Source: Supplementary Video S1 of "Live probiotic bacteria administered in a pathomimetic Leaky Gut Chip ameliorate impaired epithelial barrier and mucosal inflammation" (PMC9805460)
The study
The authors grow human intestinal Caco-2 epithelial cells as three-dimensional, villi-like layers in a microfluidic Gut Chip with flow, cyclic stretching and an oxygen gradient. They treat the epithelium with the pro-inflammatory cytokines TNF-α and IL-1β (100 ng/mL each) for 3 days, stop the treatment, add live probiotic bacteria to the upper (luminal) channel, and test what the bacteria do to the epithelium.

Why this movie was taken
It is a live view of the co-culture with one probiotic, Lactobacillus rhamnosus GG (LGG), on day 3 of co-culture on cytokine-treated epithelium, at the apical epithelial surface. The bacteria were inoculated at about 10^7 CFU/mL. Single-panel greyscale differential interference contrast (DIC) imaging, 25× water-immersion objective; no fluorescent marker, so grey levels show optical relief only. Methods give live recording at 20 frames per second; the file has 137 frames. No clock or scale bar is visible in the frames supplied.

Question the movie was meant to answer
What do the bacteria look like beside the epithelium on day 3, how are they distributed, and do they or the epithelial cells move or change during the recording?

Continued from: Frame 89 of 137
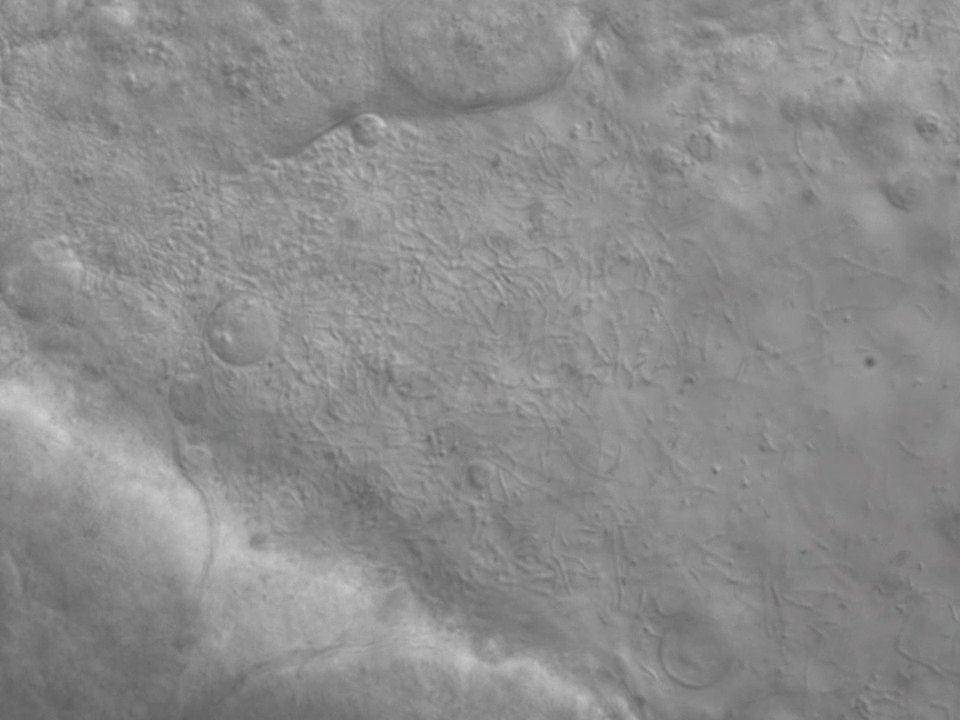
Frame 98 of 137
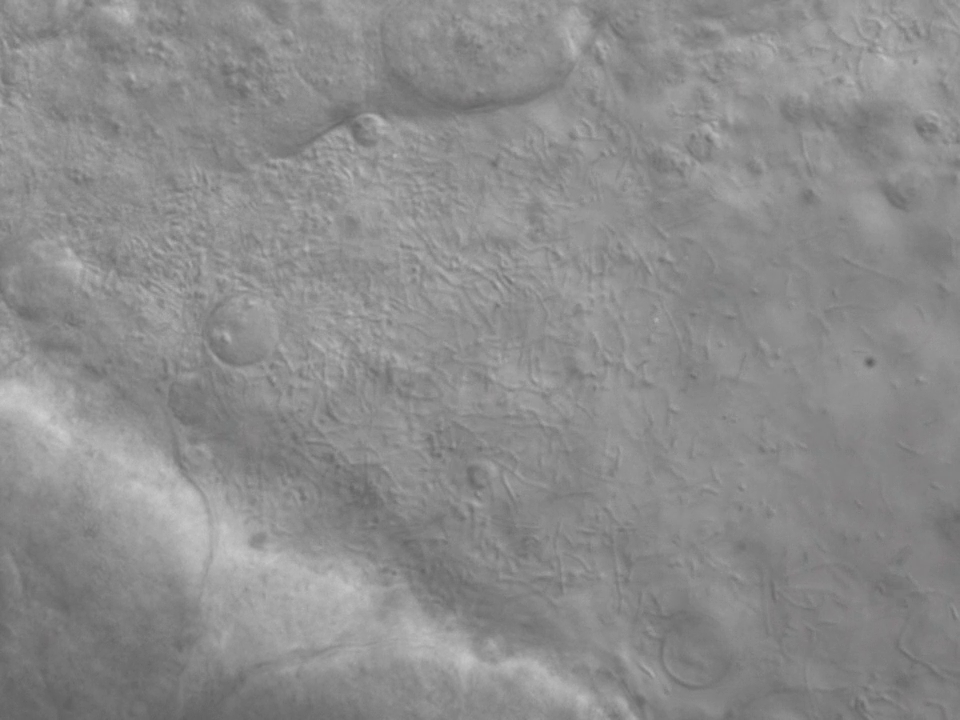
LGG rods keep turning in depth in both directions, which supports reading the compact dots as rods seen end-on. In the open lumen, several bright dots present at the start are gone by the end, and short rods lie in the same area. Individual rods cannot be followed from one form to the other, so this is an inference from the population.

Within the crowd, oblique rods near its middle still lie roughly parallel, although their spacing and outlines change gradually. The dot cluster beside the small rounded body persists, as does the hooked chain at the lumen-facing edge. The slender rod there stays too but slides sideways toward the lumen by about its own width, so it is slowed rather than firmly anchored. A long filament far out in the lumen keeps nearly the same place and angle. Crowding therefore cannot be the only restraint: length alone slows rotation, and an unseen contact or mucus could add to it.

LGG shows no common drift, and the epithelium no visible movement or shedding.

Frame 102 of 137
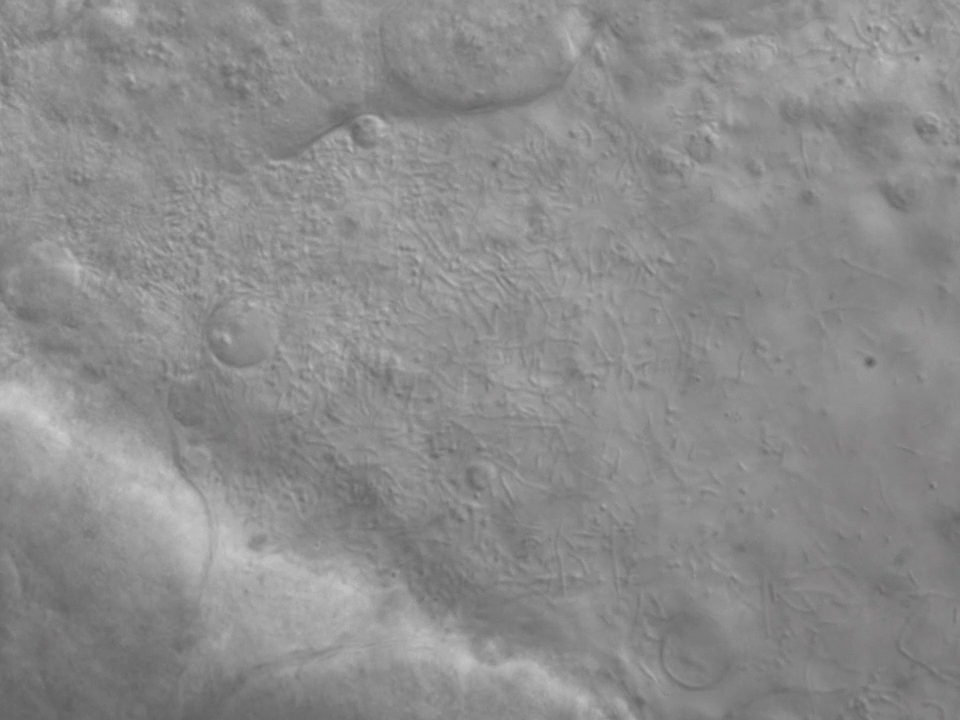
Over this shorter step, LGG's turnover is modest: many crowded rods can still be matched between the two ends, which fits hindered jostling better than swimming or a flow pulse. The oblique, roughly parallel rods in the middle of the crowd stay in place and become crisper, and curved filaments at its lumen-facing side are easier to trace. Edges of the fixed tissue do not sharpen with them, so some rods probably settled flatter in the plane of view, though I would not call this new alignment.

Near frames 100–102 the whole scene gives a brief jerk, much smaller than a rod's width, and largely settles back. Mounds and rounded bodies move together, as expected from a knock to the chip or stage, so this is neither epithelial contraction nor bacterial drift.

The slender rod and dot cluster beside the small rounded body persist, as does the long filament far out in the lumen. Smaller, less hindered LGG change sooner: one bright dot near the crowd's edge disappears, while another becomes distinct farther out, probably different rods turning end-on or crossing the focal plane.

The epithelial margins and rounded bodies show no movement, blebbing or shedding attributable to the cells.

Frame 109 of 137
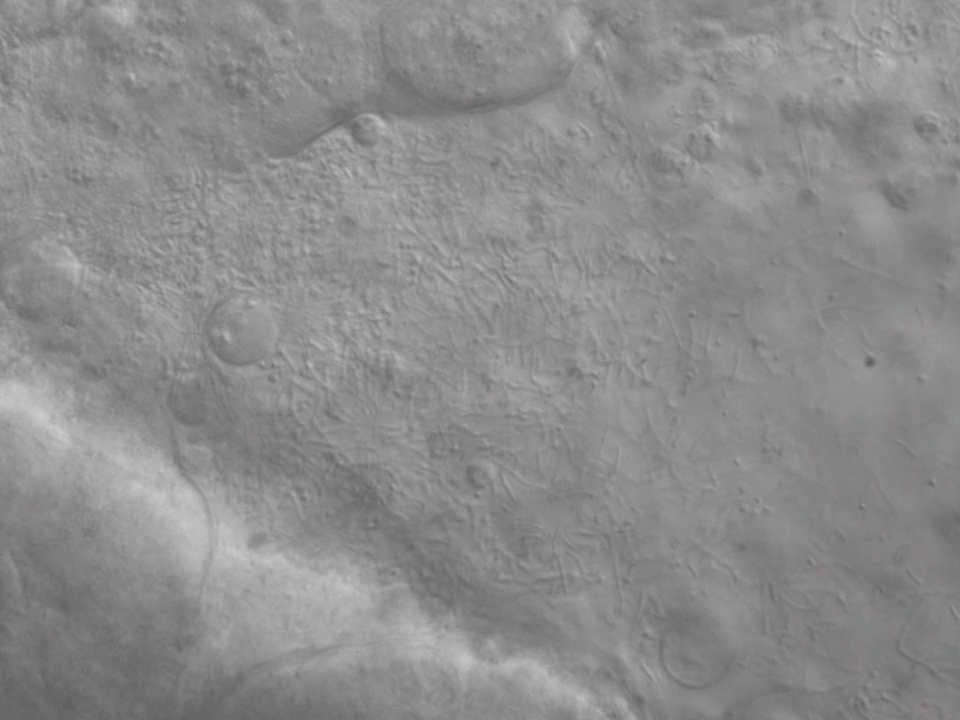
LGG turnover in the crowd now reaches longer filaments as well as single rods. Toward the lower mound, several upright, roughly parallel filaments give way to a tangle of shorter, differently angled pieces, probably because chains tilted or bent partly out of focus. This local order is therefore temporary, as expected if neighbours slow rotation without locking it. In the open lumen near that mound, the free-ended chain keeps its place but takes on a sharper bend again, so its flexing recurs, while the kinked chain beyond it keeps its shape.

Other LGG stay confined: a short comb of upright rods in the middle of the crowd stays aligned, and the slender rod beside the small rounded body and the long filament far out in the lumen barely shift. Rods and dots beside the large rounded body sharpen gradually. They could be tilting into the plane of view, so I would not read this as bacteria gathering there.

LGG shows no common drift, and the epithelium no retraction, blebbing or shedding.

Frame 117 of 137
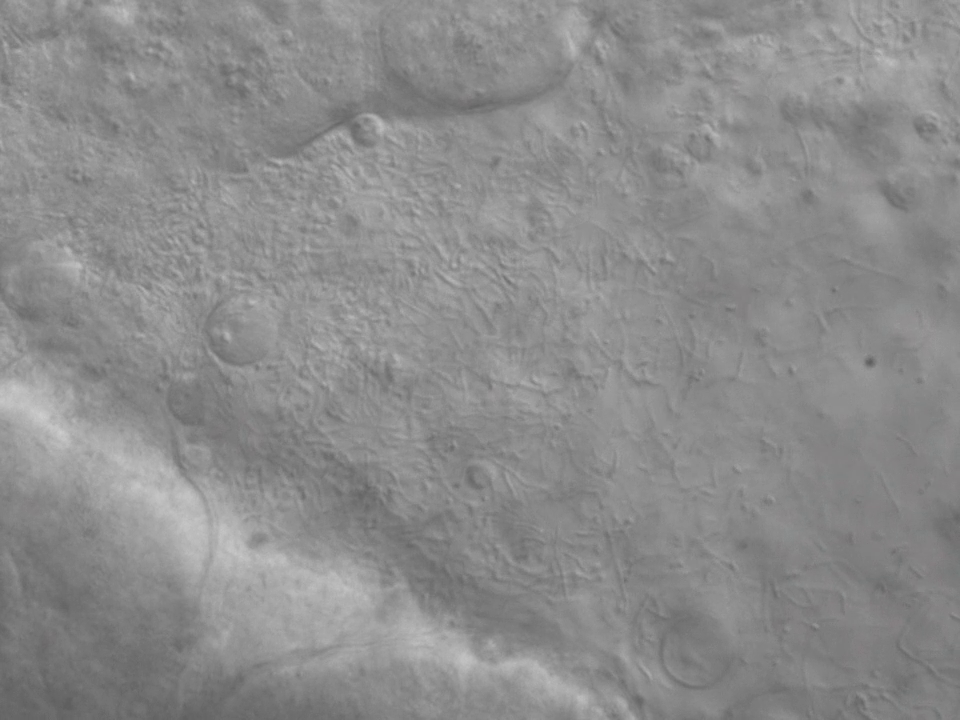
LGG's local alignment breaks down again without the crowd dispersing. In the middle of the crowd, a comb-like set of short, upright rods holds through the first half of the interval, then breaks up in two quick steps, near frames 113–114 and 116–117, leaving differently angled rods, a loose V and finer upright rods nearby. Neighbours that slow one another's rotation can hold a group until a few members tip out of line or out of focus; because recorded frames may be missing, the suddenness says little about real speed. No rods stream away, so swimming or a current is unlikely. Toward the lower mound, upright filaments become distinct again among the tangle, so order fades in one place as it returns in another.

The free-ended chain in the open lumen near that mound keeps its place, but its end segment swings round to about a right angle, while the kinked chain beyond it does not change. The slender rod beside the small rounded body and the long filament far out in the lumen remain.

Filaments beside the upper mound sharpen, which alone does not show new attachment. The epithelium shows no visible movement or shedding, and LGG no common drift.

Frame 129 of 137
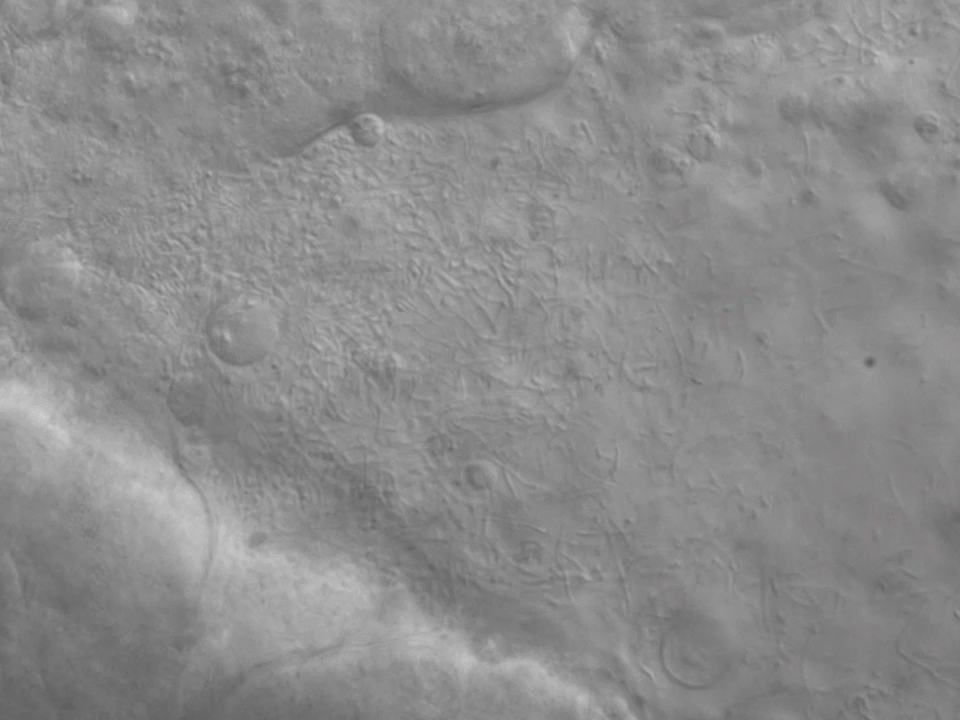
Crowded LGG outlast their freer neighbours in view, consistent with packing that slows their escape without locking them. In the middle of the crowd, the loose V and adjacent slanted rods remain recognisable as others around them tilt or fade, and a row of parallel upright rods is distinct again close to where the comb broke up, so local order can re-form within moments. Near the large rounded body, short rods gradually change spacing and angle while the dense patch stays where it was.

In the open lumen, several short rods and bright dots fade or are replaced. The free-ended chain near the lower mound breaks up visually into faint, separate pieces and an upright filament. It probably tilted or bent out of focus; DIC cannot show that it broke. The kinked chain beyond it stays in place. Much of the lumen's dimming comes in a single step near frame 128, when the fixed epithelium loses contrast too, so it is an imaging change and not evidence that bacteria were cleared.

The slender rod beside the small rounded body persists. LGG shows no common drift, and the epithelium no visible retraction, blebbing or shedding.

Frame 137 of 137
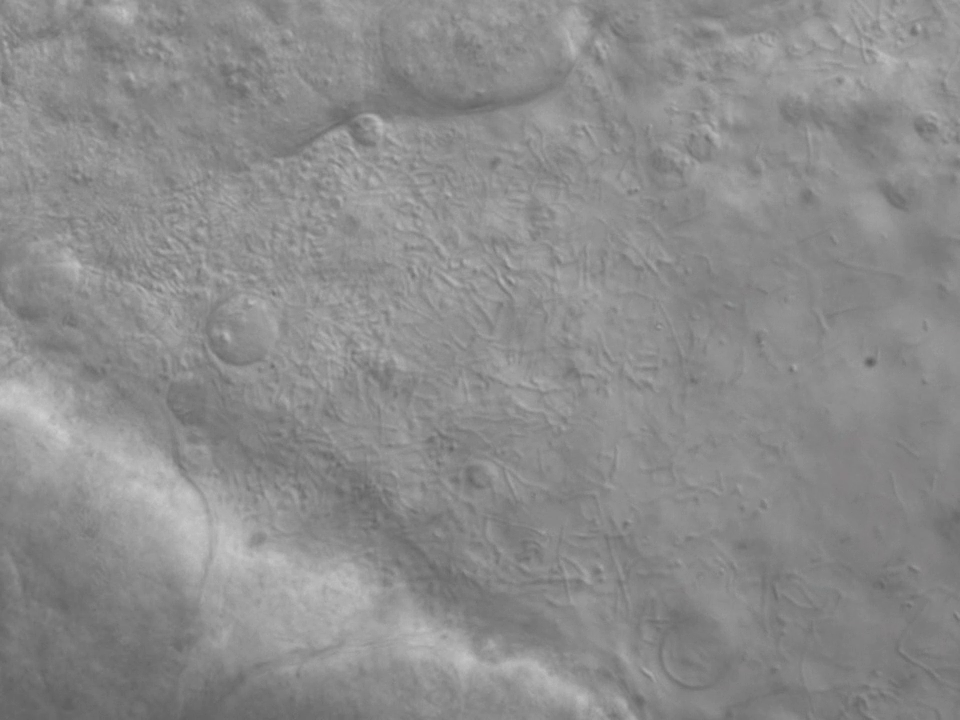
LGG ends the recording as it began, as a dense population between the mounds whose members rearrange without dispersing. In the middle of the crowd, the loose V and adjacent slanted rods persist with small shifts, while oblique filaments at the lumen-facing side become easier to trace. The slender rod beside the small rounded body is still clear. Since early in the movie it has slid sideways by two to three times its own width, so it was restrained but not firmly anchored.

Near the lower mound, an angular, bent outline is again visible where the open-lumen chain seemed to fragment. If it is the same chain, it tilted or flexed rather than broke. Rods and dots also reappear farther out, so the earlier dimming was not clearance.

Throughout, LGG shows passive, hindered jostling with hardly any common drift. Crowding and chain length probably restrain it, with adhesion possible but unproven. The epithelial margins and rounded bodies stay put apart from one brief knock to the whole scene, with no visible shedding or retraction. Nominally 7 s of DIC shows close coexistence; it cannot show whether LGG repairs or harms the barrier.

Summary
By day 3, two living partners share the lumen: a Caco-2 epithelium in villus-like mounds, and a dense LGG population of rods and longer filaments, probably chains. LGG concentrates in the recess between mounds and thins toward the open lumen, with a looser tangle beyond the far end of the upper mound; it probably grew or was retained in shelter.

LGG has no flagella, and its cells jostle with hardly any common drift, as expected from thermal motion with weak or paused flow. The crowd's pattern loses about half its similarity in eight frames (nominally 0.4 s), and the open lumen changes somewhat faster. Compact dots, present from the start, are probably rods seen end-on. Long chains flex around roughly fixed places. Parallel groups form and dissolve: a comb-like set breaks up in two quick steps between about 5.6 and 5.8 s (frames 113–117), and a similar row is distinct nearby by frame 121. The crowd persists to the end, about 6.8 s (frame 137).

The mounds and larger rounded bodies keep their positions, with no visible shedding, blebbing or retraction. One brief jerk of the whole scene (frames 100–102) is mechanical. Fixed edges stay almost equally sharp, so refocusing explains little of the turnover. Times are nominal: the first step alone changes the crowd about as much as six later frames, so the file probably does not keep even timing.

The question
The movie answers this partly. Appearance and distribution are clear: LGG forms slender rods and long, bent filaments, crowded beside the mounds and sparse in most of the open lumen (frames 1, 71 and 137). In the study's companion movie with the VSL#3 mixture, movement is also concentrated in a recess beside a mound. Bacterial movement is also clear: LGG rearranges locally, without directed swimming or clear shared drift (frames 1–2, 28, 109–117 and 129–137). The epithelium does not visibly move or change in shape (compare frames 1, 98 and 137), but seconds are too short for slow responses. Unlabelled DIC of one focal region, without an untreated or bacteria-free comparison, cannot establish adhesion, viability, junction integrity, or whether LGG helps or harms the barrier.

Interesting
1. Long LGG filaments are common. Daughter cells may be failing to separate, as in other work when loss of the LGG cell-wall hydrolase Msp1 made chains 5 to 10 times longer (PMC3281093), or single cells may be elongating under stress. I am confident of the filaments but not the cause. Membrane and DNA dyes would reveal septa; comparison with broth-grown LGG would show whether the chip promotes them.

2. Some LGG are restrained unequally. A kinked chain and a long filament far out in the lumen kept their places throughout, although nothing visible crowds them, and several rods briefly radiated from one fixed spot (frames 14–28). A slender rod beside the small rounded body stayed near it but slid sideways by two to three of its own widths, so firm anchoring there is unlikely. Mucus or pilus tethering is possible for the others, but length alone could slow them. Confidence in tethering is low. Pilus-deficient LGG, mucus staining and gentle flow steps would separate these.

3. Crowded rods repeatedly align and disorder. Steric packing in a fluid, non-rigid crowd is moderately likely, though rods tilting through the focal plane contribute. Fluorescent LGG tracked by fast volumetric imaging, alongside passive beads, could measure order and local viscosity.

